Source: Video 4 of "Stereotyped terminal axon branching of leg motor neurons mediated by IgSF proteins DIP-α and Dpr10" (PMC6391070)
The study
The authors film motor neuron axons in developing pupal legs of living Drosophila to learn how they acquire their final shape on leg muscles, and test what the cell-surface protein DIP-α, made by a few of these neurons, does in this.

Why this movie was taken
It is the control for a matching movie of a DIP-α mutant. The control carries DIP-α-T2A-Gal4 driving UAS-DIP-α. The same Gal4 drives GFP (20XUAS-6XGFP), so DIP-α-expressing leg motor neurons appear yellow on a purple-blue background; muscles are not labelled. Single panel, foreleg imaged through a window in the pupal case. The first frame labels two axons in the tibia: αTi-ltm, which targets the tibia long tendon muscle, and αTi-tadm, which targets the tarsal depressor muscle. About 35 to 45 h after puparium formation; one z-stack every 10 min; printed clock (h:min) 00:00 to 11:30. Scale bar 50 µm.

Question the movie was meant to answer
How do the shape and extent of the αTi-ltm axon change, if at all, over this period in a control leg, and where and when?

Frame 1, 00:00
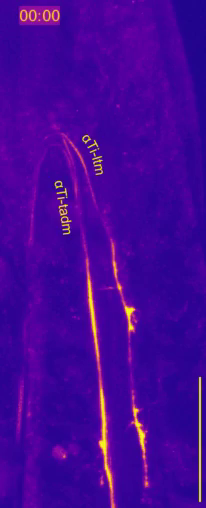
Leg motor neurons have their cell bodies in the ventral nerve cord and send single axons into the leg, where they must branch on a particular muscle before building synapses. Here the GFP-filled axons of DIP-α-expressing neurons probably run through the folded leg's femur (the faint limb), bend at the knee and enter the tibia as αTi-ltm and αTi-tadm. DIP-α is an immunoglobulin-family surface protein. In other work it binds Dpr6 and Dpr10, and leg muscles express Dpr10, so axon-muscle recognition could stabilise exploratory branches. In this control, Gal4-driven DIP-α supplies the protein, and the film asks what an axon with DIP-α does over the hours when its terminal takes shape.

At the start, αTi-ltm has already grown far down the tibia, so long-range pathfinding to this region is largely done. It has two thickened sites, one midway and one more distal, joined by a thin stretch of axon about 30 µm long. Both bear short spikes, probably filopodia sampling nearby tissue, and another fine process reaches sideways just above the proximal site. No long side branches exist yet. αTi-tadm is straighter and smoother, with one small swelling, and continues beyond the field. The muscles are unlabelled, so contact with them can only be inferred.

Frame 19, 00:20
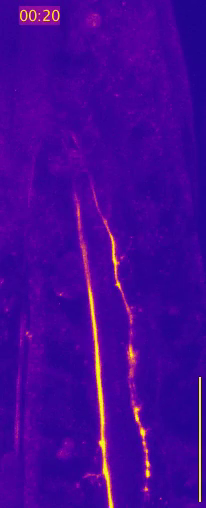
ΑTi-ltm remodels its terminal region without getting visibly longer: its visible end stays at about the same level of the tibia while the shape behind it changes. At 00:10 the distal thickening is blurred, so part of its change may be focus, but at 00:20, when it is sharp again, it is a slimmer, beaded strand with few spikes. The proximal site still carries filopodia-like spikes at 00:10 and has slimmed by 00:20. The fine sideways process above it is no longer seen, although the shaft beside it is sharp, and a fuzzy swelling has appeared about 15 µm beyond the site. Further up, a new fine process of several micrometres leaves the shaft on the side away from αTi-tadm from 00:10. The early thickenings are therefore not yet fixed branch sites. Probably actin-based protrusions are collapsing and re-forming, and cytoplasm is shifting along the shaft, as membrane contacts are tried and lost.

αTi-tadm keeps its smooth shaft but from 00:10 bears a side process, about 8 µm long at 00:20, some 13 µm beyond its swelling, so exploration is not confined to αTi-ltm. The knee bend fades from view, so the leg or focal plane has probably shifted.

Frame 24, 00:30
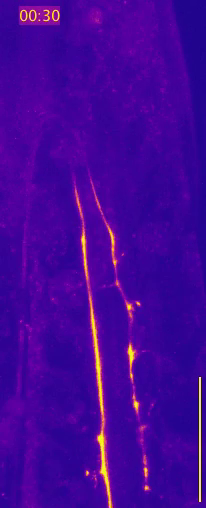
ΑTi-ltm puts out side processes from several points along its shaft while its visible end stays at about the same level, so exploration is still interstitial rather than led by the tip. The fuzzy swelling seen at 00:20 has condensed into a compact varicosity with a faint new process about 10 µm long on the side away from αTi-tadm. Appearing within one 10-min interval, it must have grown at roughly 1 µm/min, which fits an actin-driven filopodium; its faintness suggests little cytoplasm or microtubule support yet.

More proximally, two processes return to old places. A short, knobbed bud stands at the original proximal site, where a similar knob showed at 00:10, and a thin process again reaches toward αTi-tadm from the shaft site that bore one at 00:00 and 00:10. Either these were out of focus at 00:20 or the same shaft sites sprouted again; repeated sprouting would mean that some sites are favoured for protrusion even though each process is short-lived.

The distal beaded strand has dimmed and thinned in part, perhaps because cytoplasm has moved or the focus has shifted. Whether these contacts touch muscle and are held by DIP-α binding cannot be seen. αTi-tadm's side process is now broken into spots around a bright end, probably thinning or retracting.

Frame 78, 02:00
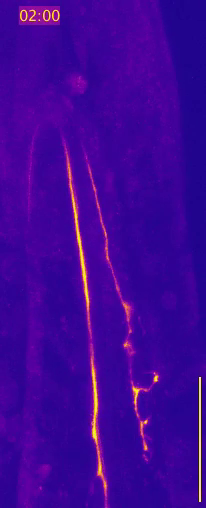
ΑTi-ltm narrows its exploration to the distal shaft, where two side processes last about an hour and only the shorter one is kept. Proximally, the process reaching toward αTi-tadm persists to 00:50 but is gone by 01:00, and the knobbed bud fades by about 01:20. The varicosity extends an arcing process of about 15 µm at 00:40, loses it by 00:50, rounds up around 01:10 and then shrinks.

Beyond it, one faint process about 10 µm long is clear by 01:00. It lengthens only to about 12-13 µm, but by 02:00 it is thicker with a swollen end. About 12 µm further along, the shaft forks from 00:40-00:50. That second process is about 9 µm long at 00:50 and roughly 25 µm at 01:00, near 1.6 µm/min, then shorter, curved at 01:40-01:50 and only a stub by 02:00. Survival therefore does not follow length: the process that fills persists, while the long thin one collapses. Filling suggests stabilisation, probably by microtubule entry and adhesion, perhaps DIP-α binding muscle Dpr10; neither is visible.

The visible tip ends roughly 10 µm more proximally than at 00:30, through retraction or loss of focus, while αTi-tadm remains largely unbranched.

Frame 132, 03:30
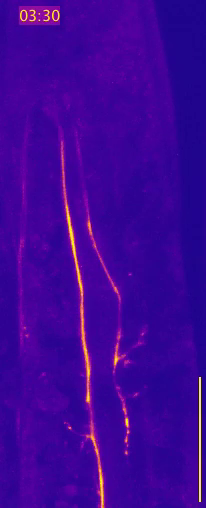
ΑTi-ltm is turning its one surviving side process into a branch that itself branches, while the main shaft also lengthens beyond it. The process keeps the same shaft site: its base moves proximally only about as far as the surrounding tissue. It extends a faint curved end from about 02:30, reaches roughly 20 µm along its path by 03:00 and carries beads and secondary twigs. By 03:10 it forks near its base, and at 03:30 a long arm and a shorter one remain. Ninety minutes at one origin strengthens the idea of stabilisation, probably a held base with actin-driven twigs still sampling around it. DIP-α binding to muscle Dpr10 could supply that hold, but neither is visible.

From the branch base, αTi-ltm's shaft reaches about 30 µm at 02:00, 44-50 µm from 03:00 to 03:20 and 39 µm at 03:30. It has probably advanced and partly withdrawn, although focus affects such faint tips. It also still explores sideways: a proximal bud at 03:00 is gone by 03:10, and a new process of about 8 µm lies some 15 µm beyond the branch from 03:20. αTi-tadm repeatedly shows fine processes near its distal swelling, so lateral exploration continues there too.

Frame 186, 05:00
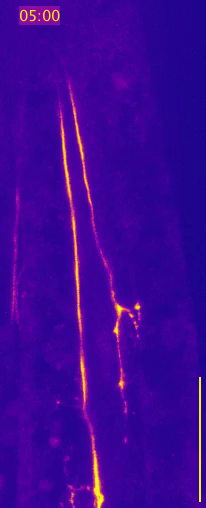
ΑTi-ltm moves the base of its lateral branch up the shaft and then consolidates it there. Between 03:30 and 04:00 the junction shifts about 7 µm proximally relative both to the shaft bend above it and to the more distal process, more than tissue drift explains. The arm stays continuous throughout, the angle between it and the shaft fills into a thick V at 03:50, and a small bud just above remains separate, tied to the arm by a fine loop at 04:00. The base therefore probably slid or zippered along the shaft, rather than the bud taking over.

From 04:10 the junction persists while its twigs keep changing, and by 05:00 it is a filled wedge bearing two beaded arms. Probably cytoplasm and microtubules are entering a base held by adhesion, with actin-driven tips still sampling. The distal process stays about 22 µm beyond the junction to 04:40, is only faint beads at 04:50 and is not seen at 05:00, so over 80 minutes of persistence does not guarantee survival. From the junction, the shaft's faint end reaches about 53-60 µm by 04:40-05:00, against 39 µm at 03:30; base sliding gives about 7 µm of this and modest tip growth probably the rest.

αTi-tadm shows a bright swelling with a side arbor in the distal tibia from 04:10-04:30, brought into view as the tissue moves proximally.

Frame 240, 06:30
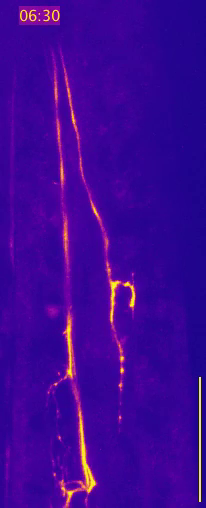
ΑTi-ltm now simplifies and reinforces its lateral branch, turning a spray of twigs into one substantial arm. At 05:10 the wedge-shaped junction carries several beaded twigs, and at 05:30 two broken strings of beads. From 05:50-06:00 a single main arm is left, and by 06:10 it is continuous, filled and hooked distally, roughly parallel to the shaft. At 06:30 it keeps this shape, with fine processes at the bend and end. Probably twigs retracted or merged while microtubules and cytoplasm entered the survivor. The hook may mean it is following a muscle surface, but muscle is unlabelled.

The junction has lasted over two hours. About 20-24 µm beyond it, αTi-ltm keeps sprouting at the place where the earlier distal process stood: a fine process at 05:10, a forked stub at 05:30, a thread of about 8 µm at 05:40, and changing buds up to 06:30. This second site repeatedly protrudes without building a lasting arm, so a favoured site for sprouting is not enough to make a branch. The shaft beyond ends as a beaded strand without clear lengthening. The general dimming at 05:40 is probably focus.

αTi-tadm's earlier faint side process is clear by 06:30, continuing as a beaded strand toward its distal arbor, so this axon is branching too, although focus shifts may have helped reveal it.

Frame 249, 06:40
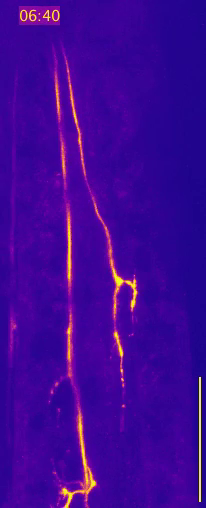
ΑTi-ltm keeps its lateral branch and strengthens the branch point. The junction fills into a broad triangle continuous with both arms, and the shaft now bends toward the branch there. This shape fits cytoplasm, and probably microtubules, entering the side arm, while tension from an adherent branch may be pulling the shaft sideways. The hook keeps its course, with a swollen end and short spikes at the bend. Beyond that end, a faint, broken process reaches about 10 µm distally, further than before, so the tip is still exploring from a stable arm.

In the shaft beyond the junction, a thick varicosity occupies a stretch that was thin, while the bright segment above it has slimmed. Cytoplasm has probably shifted distally, since the strand's visible end gains little length.

αTi-tadm's side process and distal strands are fainter, but its shaft brightness has also shifted, so a focus change could explain this as well as retraction.

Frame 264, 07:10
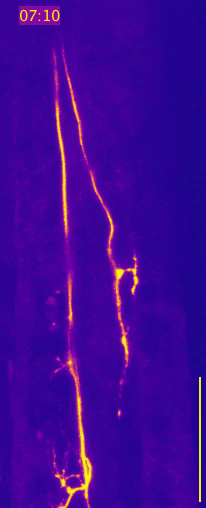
ΑTi-ltm keeps its branch point but redistributes growth within the side branch, which becomes a T with two opposed arms. The spike at the bend, only a stub at 06:40, lengthens and fills to about 6 µm pointing proximally. The distal hook breaks into beads by 07:00 and ends shorter and blunter, and the faint process beyond it is lost by then. Probably the tip's probe failed to find lasting adhesion and collapsed, while the triangular junction, still filled, held as the anchored part. The arm may be spreading both ways along a muscle surface, but muscle is unlabelled.

The shaft beyond the junction dims at 06:50 and refills by 07:10, its varicosity bearing a spike and its visible end no further along. αTi-tadm shows similar shifting segments, so my cytoplasm-shift reading at 06:40 is weak, and focus may explain much of it.

αTi-tadm's long, curved side process at 06:50 is replaced by short forked twigs at 07:10, while more fine twigs show in its distal arbor.

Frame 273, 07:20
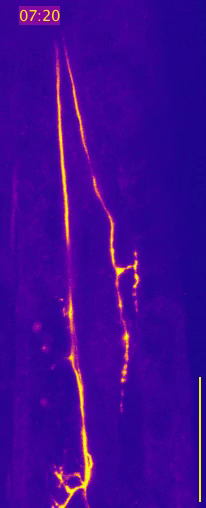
ΑTi-ltm resumes distal exploration from its side branch while keeping the branch point. The distal arm, short and blunt at 07:10, now continues as a string of beads reaching about 7 µm further, roughly 0.7 µm/min, which fits an actin-driven probe with little cytoplasm in it yet. The collapse at 07:10 was therefore a pause rather than a lasting withdrawal. The opposed proximal arm stays the same length but becomes more beaded, and the triangular junction slims, so cytoplasm may have passed into the arms. The T shape survives this, as expected if the crossbar is held by adhesion, though muscle contact is not visible.

Beyond the junction, the shaft's varicosity shrinks and brighter beads appear distal to it, yet its visible end gains no length and its terminal bead fades.

αTi-tadm has lost most of its forked side twigs, leaving fragments, and shows short new spikes some 20 µm more proximally. The fine twigs extending proximally from its distal arbor are also largely gone, by retraction or a change of focus.

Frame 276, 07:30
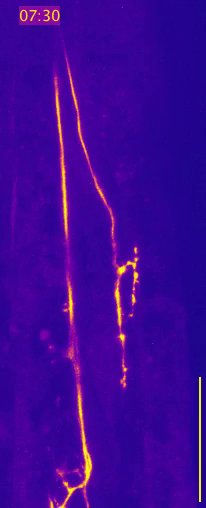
ΑTi-ltm consolidates the distal arm of its side branch while the strand at the end of its shaft thins. The faint beads that probed distally at 07:20 are now a brighter, nearly continuous arm. It ends in a small bead angled back toward the shaft, only about 3 µm further along, so filling outpaced growth. Cytoplasm, perhaps with microtubules, is probably entering a probe that has found enough adhesion to persist. The proximal arm and the junction hold, so the T-shaped branch remains the stable part of this terminal.

Beyond the junction, the shaft thickens as far as its varicosity, but the beaded strand below narrows to a thread with a knobbed, twiggy end. The faint terminal bead is gone, leaving the visible tip about 8 µm more proximal. This could be retraction with cytoplasm drawn back toward the branch. However, the shaft above the junction dims and αTi-tadm's middle swelling blurs, so focus may contribute.

αTi-tadm's proximal spikes shrink to a short forked stub but keep their place on the shaft, so this sampling has been trimmed rather than abandoned.

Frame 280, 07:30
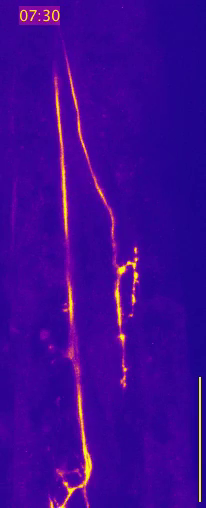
ΑTi-ltm and αTi-tadm show no change here, because the printed clock still reads 07:30 and this is the same time point shown again. No developmental time has passed, so the unchanged T-shaped side branch, the thin twiggy end of αTi-ltm's shaft and αTi-tadm's short forked stub cannot be counted as further evidence that these structures are stable. Whether αTi-ltm's newly filled distal arm is held, and whether its shaft tip has really retracted or only left focus, has to be judged from the next 10-min stack.

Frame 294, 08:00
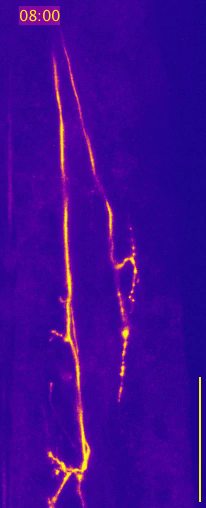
ΑTi-ltm refills and re-extends the end of its shaft while keeping its side branch. By 07:40 the thin, twiggy strand is a chain of thick beads, and by 08:00 the visible tip lies about 5-6 µm farther from the branch point than at 07:30. Any withdrawal at 07:30 was therefore temporary, or partly a loss of focus, and did not mark lasting retraction toward the branch. Cytoplasm has probably moved distally, as the varicosity also swells.

The T-shaped branch survives another half hour, but its distal arm first stretches to about 25 µm from the bend at 07:50 and then falls back to about 18 µm, thinner and beaded, by 08:00, so its filling was not final. The proximal arm now sends faint beads about 12 µm beyond the bend, up from about 8 µm. The two arms change in opposite directions between these stacks, so each is probably tested separately for adhesion. A spike beside the varicosity at 07:40 is gone by 07:50, again fitting actin-driven sampling. The junction's brightness alternates between stacks, probably through focus.

αTi-tadm shows a side process from 07:40, forked and about 7 µm long by 08:00, where its shaft was blurred before.

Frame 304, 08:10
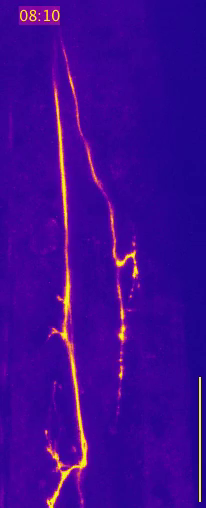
ΑTi-ltm extends its main shaft while drawing cytoplasm toward the base of its side branch. Beyond the varicosity, the strand now continues as thin beads to a faint end roughly 10 µm farther from the branch point, about 1 µm/min. The strand is dimmer than at 08:00, so this is probably an actin-driven advance with little cytoplasm in it yet, and earlier probes of this kind withdrew. The varicosity becomes lobed, and a new spike of about 5 µm leaves the shaft just above it, pointing away from αTi-tadm.

The T-shaped branch holds: its junction fills, and a triangular swelling forms in the first part of the distal arm. Beyond that the arm thins to separate beads without clearly losing reach. The proximal arm's beads fall back to about 7 µm, so its 08:00 extension was exploratory.

αTi-tadm keeps its forked side process at the same site, while the proximally directed arm of its distal arbor lengthens by several micrometres.

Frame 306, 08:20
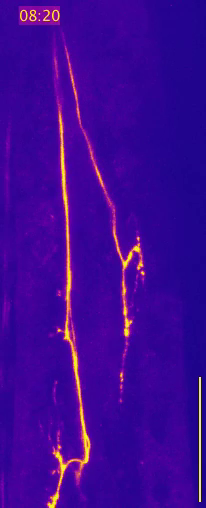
ΑTi-ltm reshapes its branch point and lets its shaft tip fall back while the side branch keeps sampling. The junction changes from a rounded U to a sharp Y, and the shaft now angles toward the branch, shifted sideways by about 2-3 µm. This could be tension from an adherent crossbar straightening the link, though small tissue movement could add to it.

Cytoplasm appears to move on: the swelling in the distal arm has thinned, with separate beads at its end, while the shaft just beyond the junction is fuller. A faint thread from that arm extends about 5 µm further and curves toward the shaft's varicosity. The 08:10 shaft spike is gone and a shorter one now leaves the varicosity, facing the thread, though contact is unresolved.

The shaft's visible tip is 8-10 µm more proximal, so the 08:10 advance was exploratory or has partly left focus. αTi-tadm's two proximal side processes also shrink or fragment, while fine twigs persist in its distal arbor.

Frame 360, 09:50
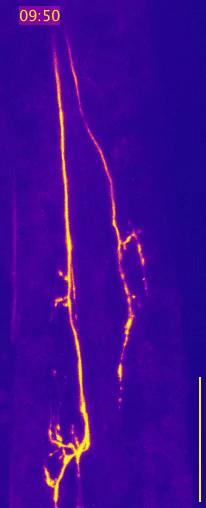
ΑTi-ltm turns its T-shaped side branch into one long, distally directed arm. The proximal arm's faint extension is down to short spikes at 08:50-09:00, returns to about 10 µm at 09:10 and is lost again by 09:20, so the crossbar is not held equally at both ends. From the bend, the filled distal arm lengthens from about 15 to 24 µm, slowly to 18-19 µm by 08:50 and then in a step between 09:10 and 09:20, and keeps its new length to 09:50. It stays thin and beaded, probably an actin-led extension now partly held by adhesion. Its course alongside the shaft might follow muscle, which is unlabelled.

αTi-ltm's shaft also gains ground: its end lies about 55 µm from the branch point at 08:20, mostly 58-61 µm from 08:30 and 66 µm at 09:50, apart from stacks where its last stretch fades. Short buds form again about 21 µm beyond the branch point from 09:10. The junction shifts proximally by about 9 µm and αTi-tadm's side processes by about 12 µm, so tissue movement probably contributes.

αTi-tadm elaborates its own terminal: buds on the link between shaft and distal arbor from 09:20 become several filled, proximally pointing twigs by 09:50. Its two shaft side processes also persist, so their shrinkage at 08:20 was not elimination.

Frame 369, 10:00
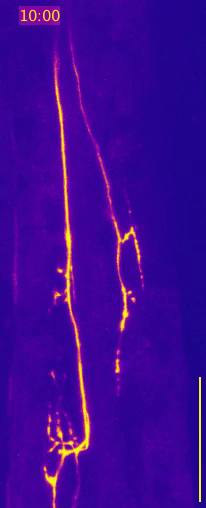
ΑTi-ltm now fills its long distal arm rather than lengthening it. The arm's separate beads become a nearly continuous strand, while its reach beyond the bend stays at about 24 µm. Cytoplasm, perhaps with microtubules, is probably entering an extension that has found adhesion, although earlier filling at 07:30 did not last. From the bend a very faint, broken thread reaches roughly 15 µm proximally, so sampling in that direction has resumed after its loss at 09:20.

The shaft loses its kink above the junction, and the beaded stretch below becomes smooth and thin, consistent with tension along the axon or tissue movement. Farther down, about 20 µm from the branch point, two knobbed buds sit side by side on the face away from αTi-tadm, where short buds already stood, so this site keeps sprouting without yet making an arm. The shaft thickens there, but the strand beyond thins and its visible tip gains no length.

αTi-tadm's proximally pointing arbor twigs lengthen into beaded processes, and a thin distal process beside its main stem fills. Both axons are therefore elaborating branches behind their tips, though focus may account for some brightening.

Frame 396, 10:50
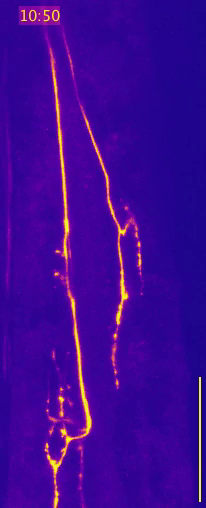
ΑTi-ltm fills the end of its shaft first, then lengthens its side arm again. From 10:20 the patchy strand beyond the varicosity gains beads, and by 10:50 it is almost continuous, although its tip remains about 62 µm from the branch point. Cytoplasm has probably entered an existing process, since filling occurs without clear growth. The knobbed buds merge into a single stub, and a twig below them at 10:30 is gone by 10:40, so lateral sampling there is still transient.

The filled part of the side arm varies between about 19 and 25 µm from 10:10 to 10:40. Separate faint beads appear beyond it at 10:40, about 27-32 µm from the bend, and at 10:50 they are still there, reaching about 30 µm and now joined to the arm by a faint strand. This fits an actin-led probe that has lasted one interval, so its survival is barely tested. The thread pointing proximally at 10:00 has mostly withdrawn, leaving a short, bead-tipped spike at the bend.

αTi-tadm keeps its two side processes, with the lower one fading. In its arbor, a central twig fills and lengthens proximally, while a beaded arm from the distal fork nearly closes a loop; other twigs dim, perhaps through focus.

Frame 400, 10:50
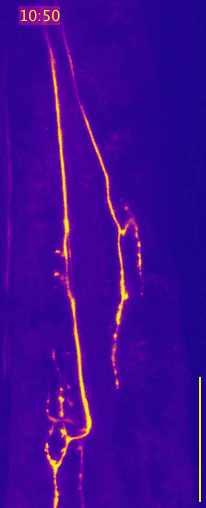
ΑTi-ltm and αTi-tadm show no change here, because the printed clock still reads 10:50 and the same time point is being shown again. No developmental time has passed, so the matching shapes cannot count as evidence that any branch is stable. αTi-ltm's faint, beaded side-arm extension, about 30 µm beyond the bend, has therefore been seen in only two successive stacks. Earlier probes of this kind often withdrew within one or two stacks, so the next 10-min stack must show whether this one fills, as it would if adhesion is holding it, or collapses. The same applies to the refilled end of αTi-ltm's shaft and to the nearly closed loop in αTi-tadm's distal arbor.

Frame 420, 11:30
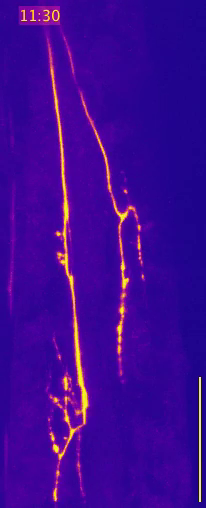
ΑTi-ltm holds its side-arm extension and fills it, so this probe passes the test set at 10:50. The arm keeps about 29-30 µm of reach from the bend for 40 min, and its faint outer half becomes a beaded strand by 11:30. Cytoplasm is probably entering an extension held by adhesion, perhaps through DIP-α and muscle Dpr10, both unseen. A broken thread again samples about 14 µm proximally from the bend. The shaft end fills into a chain of varicosities and gains perhaps 3-4 µm, while a bead beside it at 11:00 is gone by 11:10. Over the film, lasting growth has come mainly from this side branch, built by repeated trial and selective retention.

αTi-tadm shows a second strand from its bend into the proximally pointing twigs, sharp at 11:20 and dimmer by 11:30. It was already blurred there earlier, so focus probably revealed it. The lower shaft process fills into a bead cluster. Both axons' branch points shift proximally together, indicating tissue movement.

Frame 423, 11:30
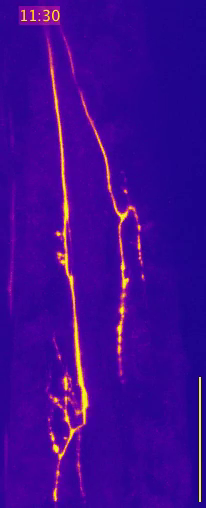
ΑTi-ltm and αTi-tadm show no change here, because the printed clock still reads 11:30 and the final time point is being held. The matching shapes therefore add no evidence that any branch is stable, and the fate of αTi-ltm's faint, proximally pointing thread stays unknown.

αTi-ltm ends the film with a varicose shaft and one long, beaded side branch, whose roughly 30 µm reach from the bend had already lasted 40 min before this hold. In this control, then, the axon kept its distal terminal and elaborated it from behind the tip, while most other side processes were lost. That pattern fits selective adhesion of exploratory branches, perhaps through DIP-α and muscle Dpr10. This movie alone cannot show that DIP-α is required, because neither muscle contact nor the protein is visible; that needs the matching mutant.

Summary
DIP-α-expressing leg motor neurons reach their muscle regions early, then shape terminals by growing many side processes and keeping few. At 00:00 αTi-ltm already ran far down the tibia, bearing only short, filopodia-like spikes. Most side processes then came and went. One, clear by 01:00, can be followed to the end as the lasting branch. Its base kept its place to 03:30, slid about 7 µm up the shaft by 04:00 and filled into a wedge by 05:00. Its twigs became one main arm by about 06:00, a T by 07:10, then mainly a distal arm that first reached about 30 µm at 10:40-10:50 and filled by 11:30.

The shaft also lengthened. From branch point to visible tip it measured about 30 µm at 02:00, 53-60 at 04:40-05:00 (about 7 of this from base sliding), 49 at 07:30, 66 at 09:50 and 66 at 11:30, although focus affects faint tips. αTi-tadm built a bushier arbor. Actin-driven sampling followed by adhesion, perhaps of DIP-α to muscle Dpr10, would fit, but none of these was visible. In larvae, DIP-α-deficient axons still send filopodia to a target muscle but fail to stabilise the branch (PMC6391064).

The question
In this control leg, αTi-ltm changes from an almost unbranched axon (00:00) to a varicose shaft with a lasting side branch (11:30). The branch arises behind the tip, starts by 01:00, is established by 05:00, and is remodelled and extended unevenly (07:30, 09:50, 11:30). From its bend, the distal arm measures about 21, 24 and 29 µm in those three frames, with shortening in between. A second site, about 20-24 µm beyond the branch point, sprouts repeatedly (03:50-06:30, 09:10-11:30) but never builds a lasting arm. The shaft tip retracts and re-advances, with a probable net gain of 6-13 µm after 05:00. The movie answers the shape question clearly for one leg, and the extent question partly, because the knee leaves view and focus varies. It cannot show muscle contact or DIP-α's requirement. In the matching mutant movie, αTi-ltm also makes short side processes, but in stacks sampled every 30 min none becomes a lasting branch; that is one leg against one leg.

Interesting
1. αTi-tadm's lower side-process site moves proximally much further than its neighbours. From 06:00 to 11:30 it moves about 49 µm, while αTi-ltm's branch point moves about 28 µm and αTi-tadm's own arbor bend about 27 µm. The stretch of αTi-tadm between side process and bend therefore lengthens from about 42 to 64 µm. Uneven tissue growth, or a branch base sliding along the shaft as αTi-ltm's did at 03:30-04:00, could explain it. The difference is clear, its cause is not. Labelling muscle, tendon and cuticle, with sparse marks on the axon, would separate these.

2. αTi-ltm's shaft bends toward its branch at 06:40 and 08:20, suggesting tension from an adherent arm. My confidence is low to moderate, as tissue movement could bend it too. Cutting the arm by laser should make the shaft recoil if tension is real. Muscle labelling would show where the arm adheres.

3. αTi-tadm makes several twigs pointing back toward the knee (09:50, 11:30), whereas αTi-ltm keeps one main, distally directed arm, although both use the same driver. The difference is clear here, but late visibility partly reflects movement into the field. Muscle geometry, local Dpr10 or neuron-specific programmes could explain it. Imaging more legs with labelled muscle, then removing Dpr10 from one target muscle, would test this.

